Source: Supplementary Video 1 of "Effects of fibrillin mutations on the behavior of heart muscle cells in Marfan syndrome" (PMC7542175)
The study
The authors differentiate human induced pluripotent stem cells (hiPSCs) from a Marfan syndrome patient with an FBN1 (fibrillin-1) mutation, c.3725G>A in exon 30, and an isogenic line with that mutation repaired by CRISPR-Cas9, into cardiomyocytes. They compare the mechanics, contraction and electrical activity of the two.

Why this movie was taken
It is the representative clip of the corrected (repaired, isogenic control) culture; a companion movie shows the Marfan culture. Such clips, of about 25-day-old cultures, were analysed with Musclemotion software, which compares pixel intensities in each frame with a reference frame to measure displacement. Single grey-scale panel, with no fluorescent marker described; the imaging mode for the movie is not stated. In this culture system cardiomyocytes grow as a layer on top of a basal layer of other cells. Recorded at 30 frames per second; no clock or scale bar in the frames. The playback speed of this file is not stated, and many frames are duplicates.

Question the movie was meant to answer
Does the cell layer move, and if so where, by how much, and with what timing?

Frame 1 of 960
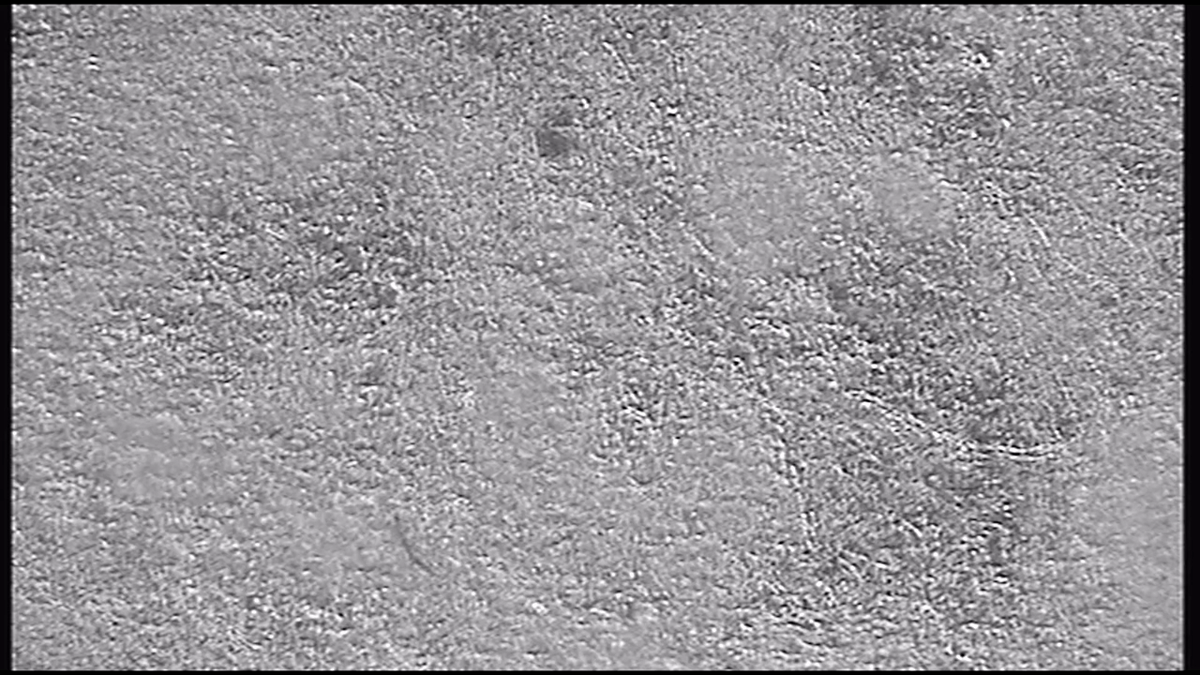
This is a confluent sheet of roughly 25-day-old human cardiomyocytes lying over a basal layer of other cells. In such cultures, pacemaker-like cells depolarise spontaneously and gap junctions pass the action potential to their neighbours. Calcium entry then triggers release from the sarcoplasmic reticulum, and myosin pulls on actin until calcium is pumped away and the sheet recoils. Each contraction works against the underlying cells and their matrix, where secreted fibrillin-1 assembles into microfibrils that help set tissue mechanics and hold latent TGF-β. Here the FBN1 mutation has been repaired, so the culture gives the reference beat against which the Marfan cells' displacement and timing can be judged.

The layer covers the whole field without an open gap, so force and current could spread widely, although continuity alone does not prove electrical coupling. It is not uniform: coarse, granular patches, probably thicker or more densely packed cells, lie among smoother areas, and a few curved ridges run through one dense region, perhaps aligned cells or matrix bundles. Individual cell borders and sarcomeres are not resolved. A single frame cannot tell whether the muscle is relaxed or shortened; only displacement of this texture in later frames will show that.

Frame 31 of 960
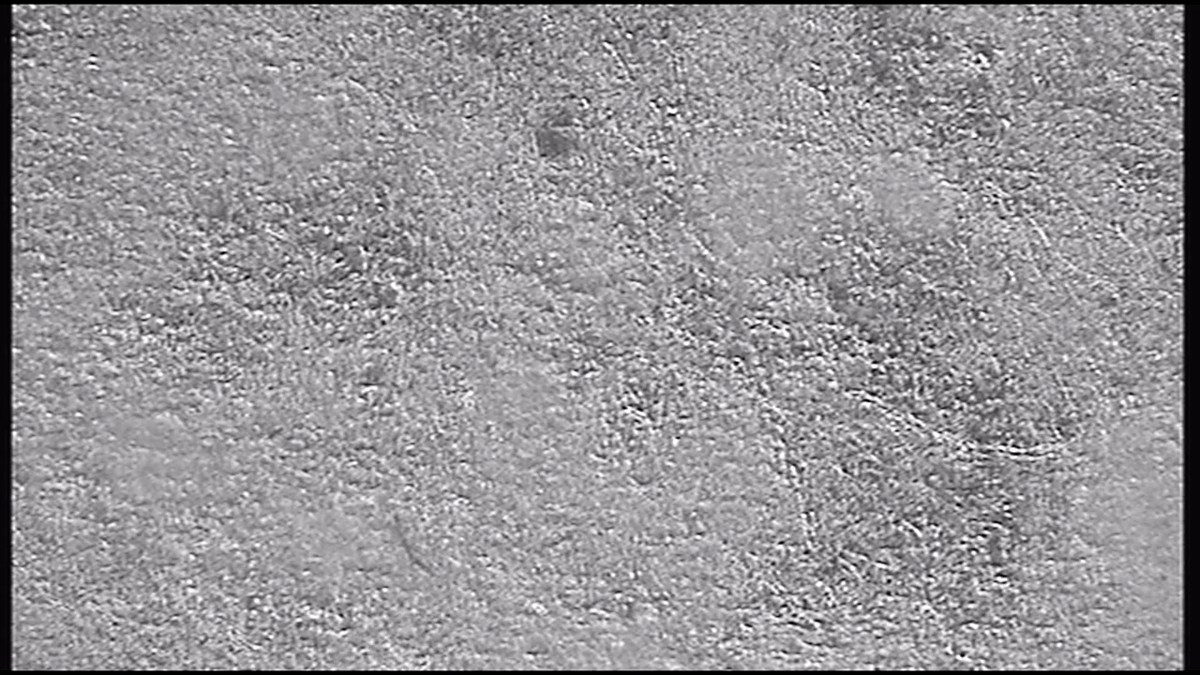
The sheet makes no visible contraction over these 30 frames. The curved ridges, granular patches and smoother areas keep their positions and spacing, and the slight flicker in fine texture has no consistent direction, as pulling muscle would give. The simplest reading is that the cardiomyocytes are between beats. In that state, cytosolic calcium would be low, troponin-tropomyosin would hold most myosin off actin, and pacemaker-like cells would be drifting back toward threshold, but none of this is measured here.

The interval is about one second if the file plays in real time, though duplicated frames and the unstated playback speed make that uncertain. Spontaneous hiPSC-cardiomyocyte beats often come a second or more apart, so a pause like this does not suggest failure. A shortening too small to see, restrained by the basal cells and matrix, also remains possible. These frames therefore give a provisional resting position for judging later displacement.

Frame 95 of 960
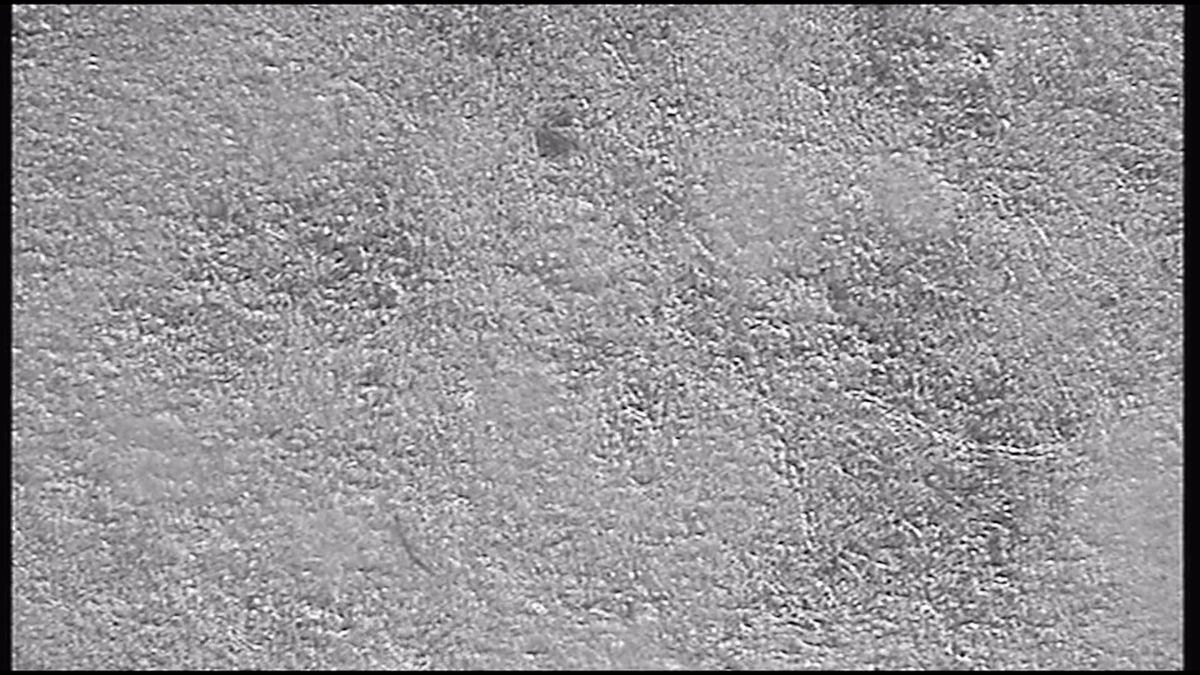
The cardiomyocytes contract once, fully and across the whole sheet, just after this interval opens, and then rest. The layer is still at frame 31, reaches peak displacement by frame 35 and is mostly back by frame 45. A calcium-driven twitch fits this well: shortening develops within about 0.13 second in real time, half the excursion lasts about 0.27 second, and the tissue then springs back as calcium is pumped away and cross-bridges let go.

The cells do not move as one block. Cells of the smooth area travel toward the dense region, the granular strip at the end of the chain-like border moves toward that border by up to about 0.7% of the field width, and the curved ridges flatten while shifting a smaller distance toward the same zone. Tissue therefore converges on the smooth-dense border, where shortening is probably strongest. Cells far across the sheet also move at nearly the same time, so excitation is probably shared widely, though passive pulling could contribute. From about frame 50 to frame 95 the sheet lies quiet, as in diastole.

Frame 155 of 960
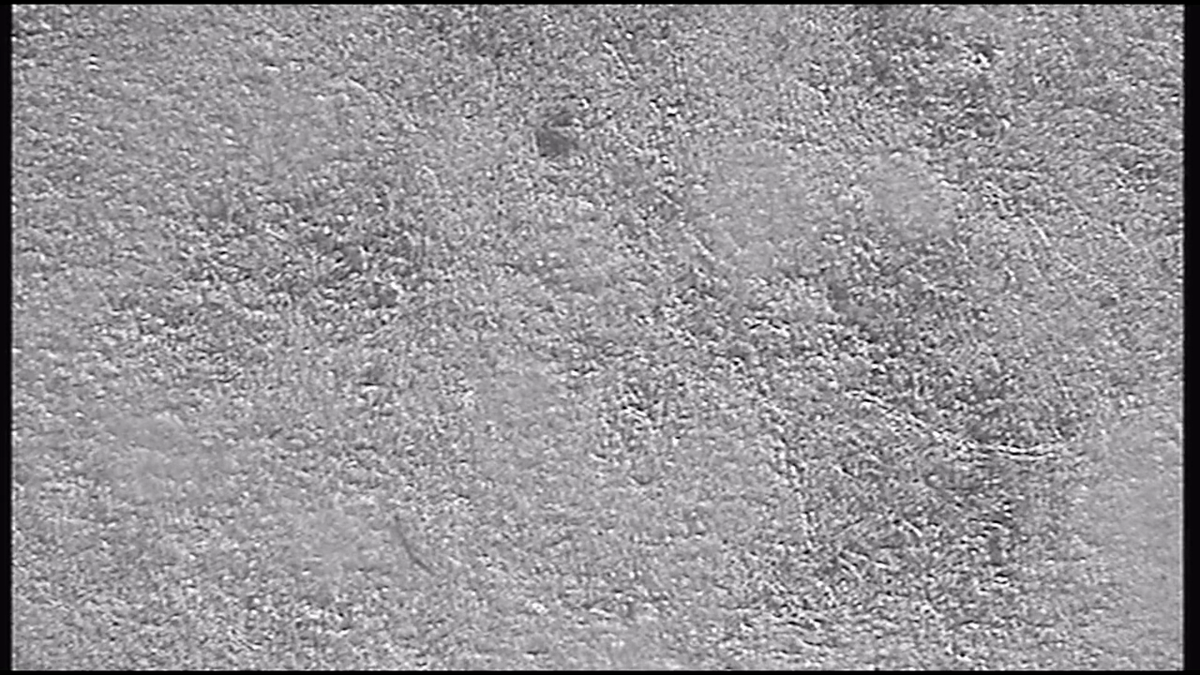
The cardiomyocytes beat a second time, near frame 99, and repeat the first contraction closely before resting again. Cells of the smooth area and the granular strip once more converge on the smooth-dense border, while the ridges flatten, and the movement is as large as before. One action potential probably swept the coupled sheet each time, about 64 frames or 2.1 seconds apart in real time.

Recoil is not equally fast everywhere. The ridges return almost fully within about 0.2 second of peak, whereas the strip beside the border keeps a small residue that fades over a further half second. Uniformly slow calcium removal should delay both, so local differences in viscous drag, in attachment to the basal layer or in the cells' own relaxation probably shape the tail. From about frame 120 to frame 155 the layer is at rest, and two events cannot yet establish a rhythm.

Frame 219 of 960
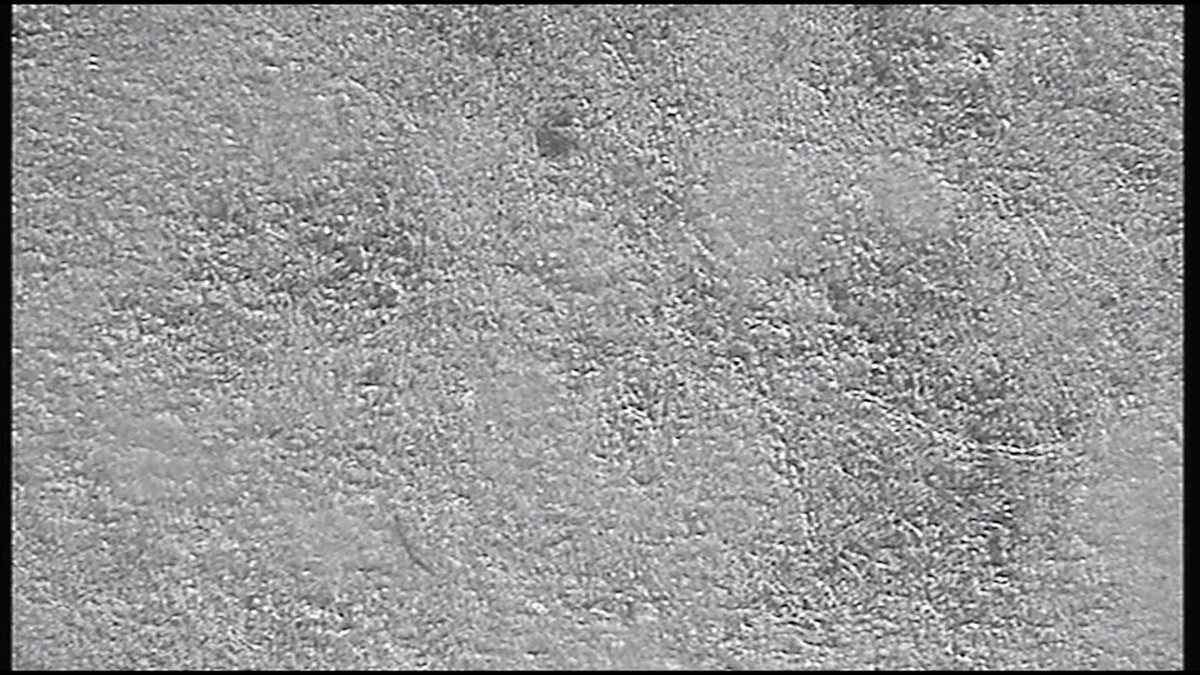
The cardiomyocytes contract for a third time, with a peak near frame 163, and then rest. The beat is as large as the first two: the smooth area's cells and the granular strip converge on the smooth-dense border, the ridges flatten, and distant cells move too. By frame 166 the sheet is already relaxing, and by frame 176 nearly all of the displacement is gone.

The two intervals so far are both about 64 frames, or 2.1 seconds in real time, which suggests a regular pacemaker exciting the same mechanically linked tissue. The coherent, opposed movements on either side of the border are what shortening cells would produce, and a change in image grain alone would not produce them. Return to nearly the same position argues against contracture or slippage over the basal layer.

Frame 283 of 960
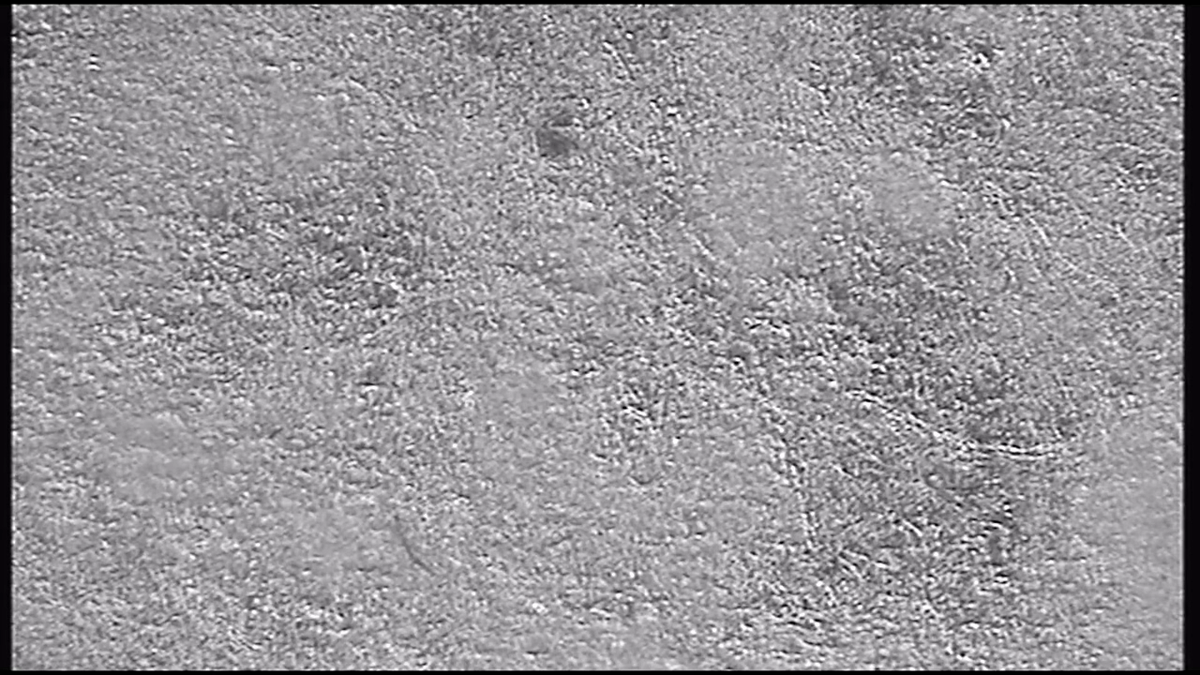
The cardiomyocytes contract for a fourth time, with a peak near frame 227, and then relax for the rest of the interval. At frame 230 the sheet is already recoiling; by frame 240 granular clusters and the chain-like border are nearly back in place. Shortening and most of the recoil fit within about half a second in real time, as expected if calcium triggers cross-bridge pulling and is then pumped away while stretched cells and matrix restore the resting shape.

Three successive intervals of about 64 frames make a steady rhythm near 28 beats per minute in real time. That is slow compared with about 53 per minute reported for 30-day hiPSC-derived pacemaker cells [PMC8245366], so the cells setting the pace here may depolarise more slowly, or conditions such as temperature may differ. The four beats differ in overall movement by only a few percent, so excitation and force seem reliable.

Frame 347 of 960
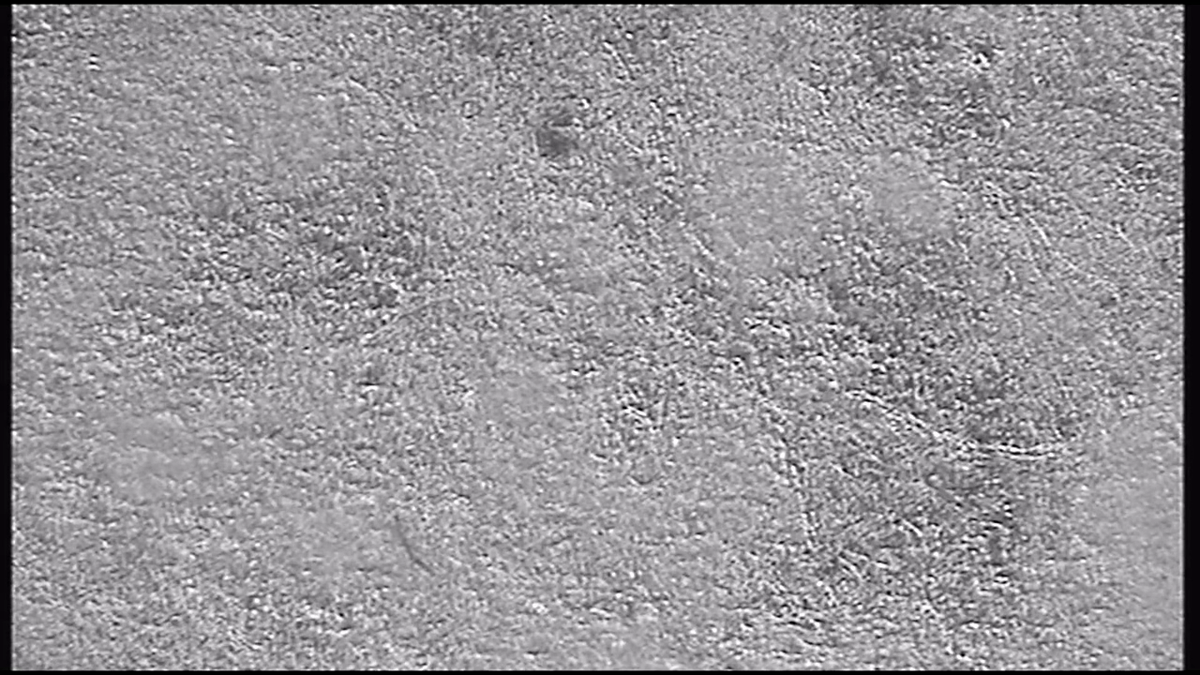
The cardiomyocytes contract briefly and relax early in this interval, for the fifth time and with the same size as before. The peak falls near frame 291. At frame 294 the curved ridges still look straighter and the grain along the smooth-dense border is displaced; by frame 304 both have largely recovered, and they stay at rest through frame 347.

Most of the sheet moves together within about one frame, or 0.03 second, so any wave crosses this field too fast to follow in most places. The patch beyond the fine strands differs: beside the dense region its cells are first drawn slightly toward that region, then move the other way, and its main displacement comes about 2 frames, or 0.07 second, later. A likely reading is passive tugging followed by later local shortening, which would fit delayed conduction into that patch; slower mechanics there could look the same. Five beats about 64 frames apart suggest one dominant pacemaker near 28 per minute in real time, with a long quiet phase while it returns to threshold.

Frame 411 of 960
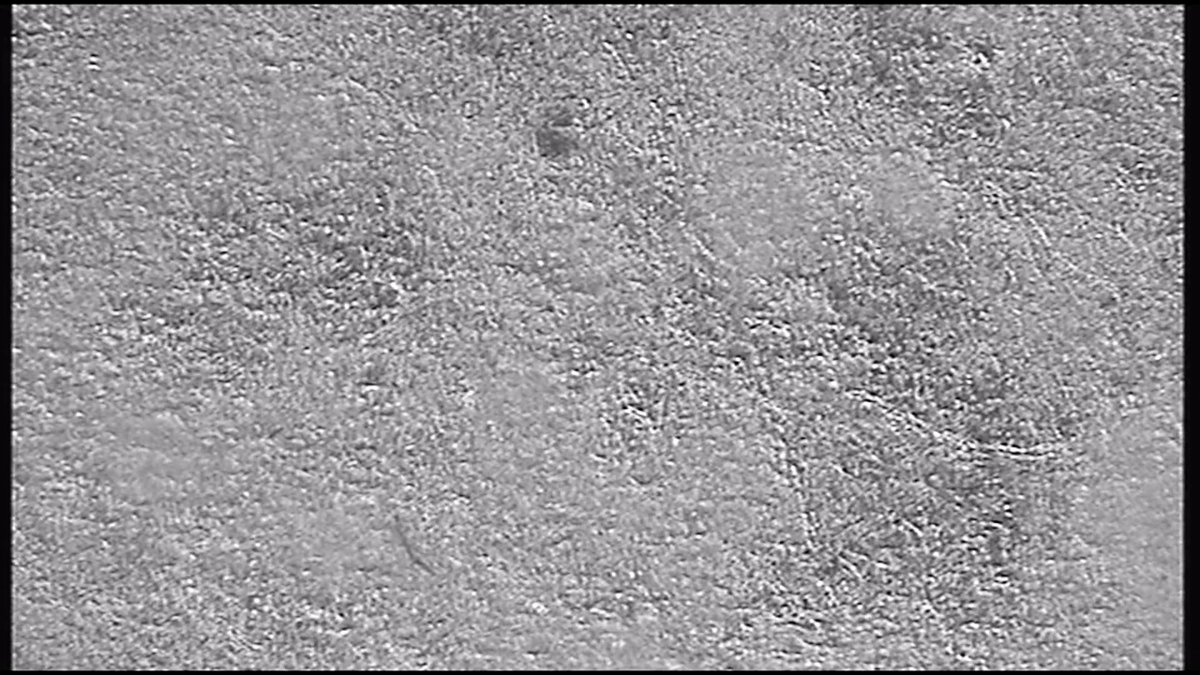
The cardiomyocytes beat once more, near frame 357, then relax fully and rest. At frame 358 the curved ridges are straightened, and the granular strip beside the smooth area is drawn toward the smooth-dense border; by frame 368 both are nearly back, and they hold that position through frame 411. The ridges are probably cell or matrix bundles pulled taut by shortening neighbours, though active shortening along them could look the same. The distant dense patch moves at nearly the same time, which fits coupled excitation or passive tugging through the sheet.

This sixth beat comes about 66 frames after the fifth, against 64 before, a difference no larger than the timing error. A steady pacemaker therefore remains likely, near 28 beats per minute if playback is real time. Because the ridges regain their earlier shape, the layer shows no slippage or residual shortening; recoil probably draws on elasticity of both cells and matrix, but fibrillin's share cannot be judged here.

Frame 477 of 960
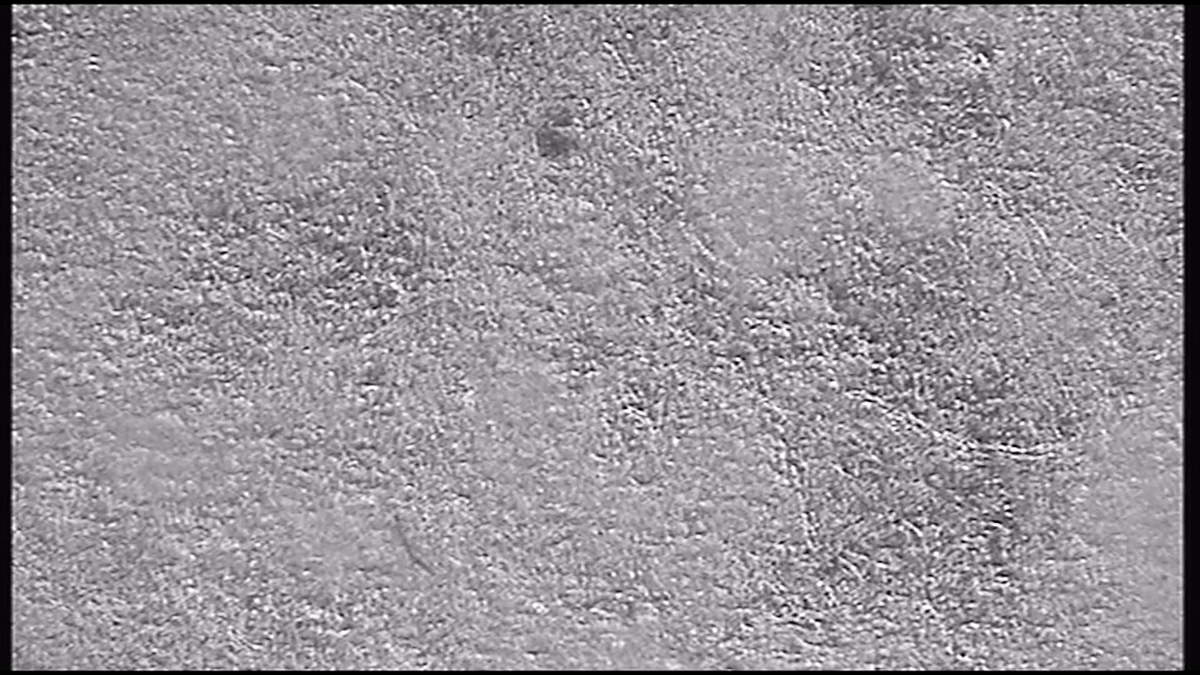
The cardiomyocytes contract for a seventh time, near frame 423, then relax and stay quiet. At frame 422 the curved ridges straighten again and the granular strip is drawn toward the smooth-dense border; by frame 433 the resting pattern is nearly back, and it holds through frame 477. The ridges and the strip do not move as one block: the strip travels about twice as far or more, and the two move in opposite directions toward the zone between them. The layer therefore strains unevenly, with stronger or less restrained cells stretching others.

Another interval of about 66 frames keeps one dominant pacemaker likely. In hiPSC-cardiomyocytes, automaticity comes from coupled membrane and calcium clocks [PMC13466060], so slow diastolic depolarisation and calcium release from the stores probably set the pause together. The seven contractions differ by only a few percent in overall movement, which shows steady force output; calcium itself is not measured. The cells should contract again near frame 489.

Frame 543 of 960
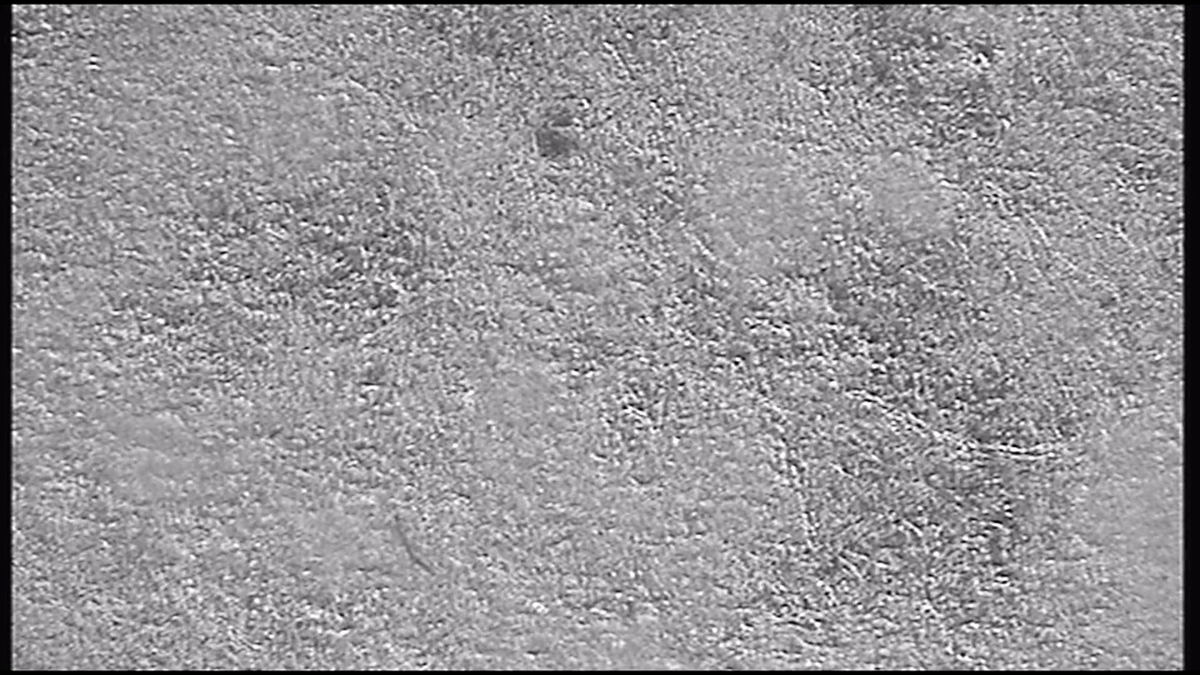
The cardiomyocytes contract an eighth time at the predicted moment, near frame 489, then relax and rest. At frame 488 the curved ridges flatten and shift slightly toward the smooth-dense border, while the granular strip on the other side moves toward that border too. By frame 499 both have nearly regained their resting positions, which they hold through frame 543. The tissue between them therefore shortens, with cross-bridges probably drawing its edges together while the ridges are pulled taut. The lower part of the dense region itself hardly moves, so it may be more firmly attached, stiffer or balanced by equal pull from both sides.

The successful forecast supports a stable pacemaker and reliable conversion of excitation into contraction. The resting ridge shape is unchanged after eight beats, as expected if calcium is cleared fully and the cells, basal layer and matrix recoil elastically. Repairing FBN1 may contribute to that recoil, but only the Marfan comparison could test it.

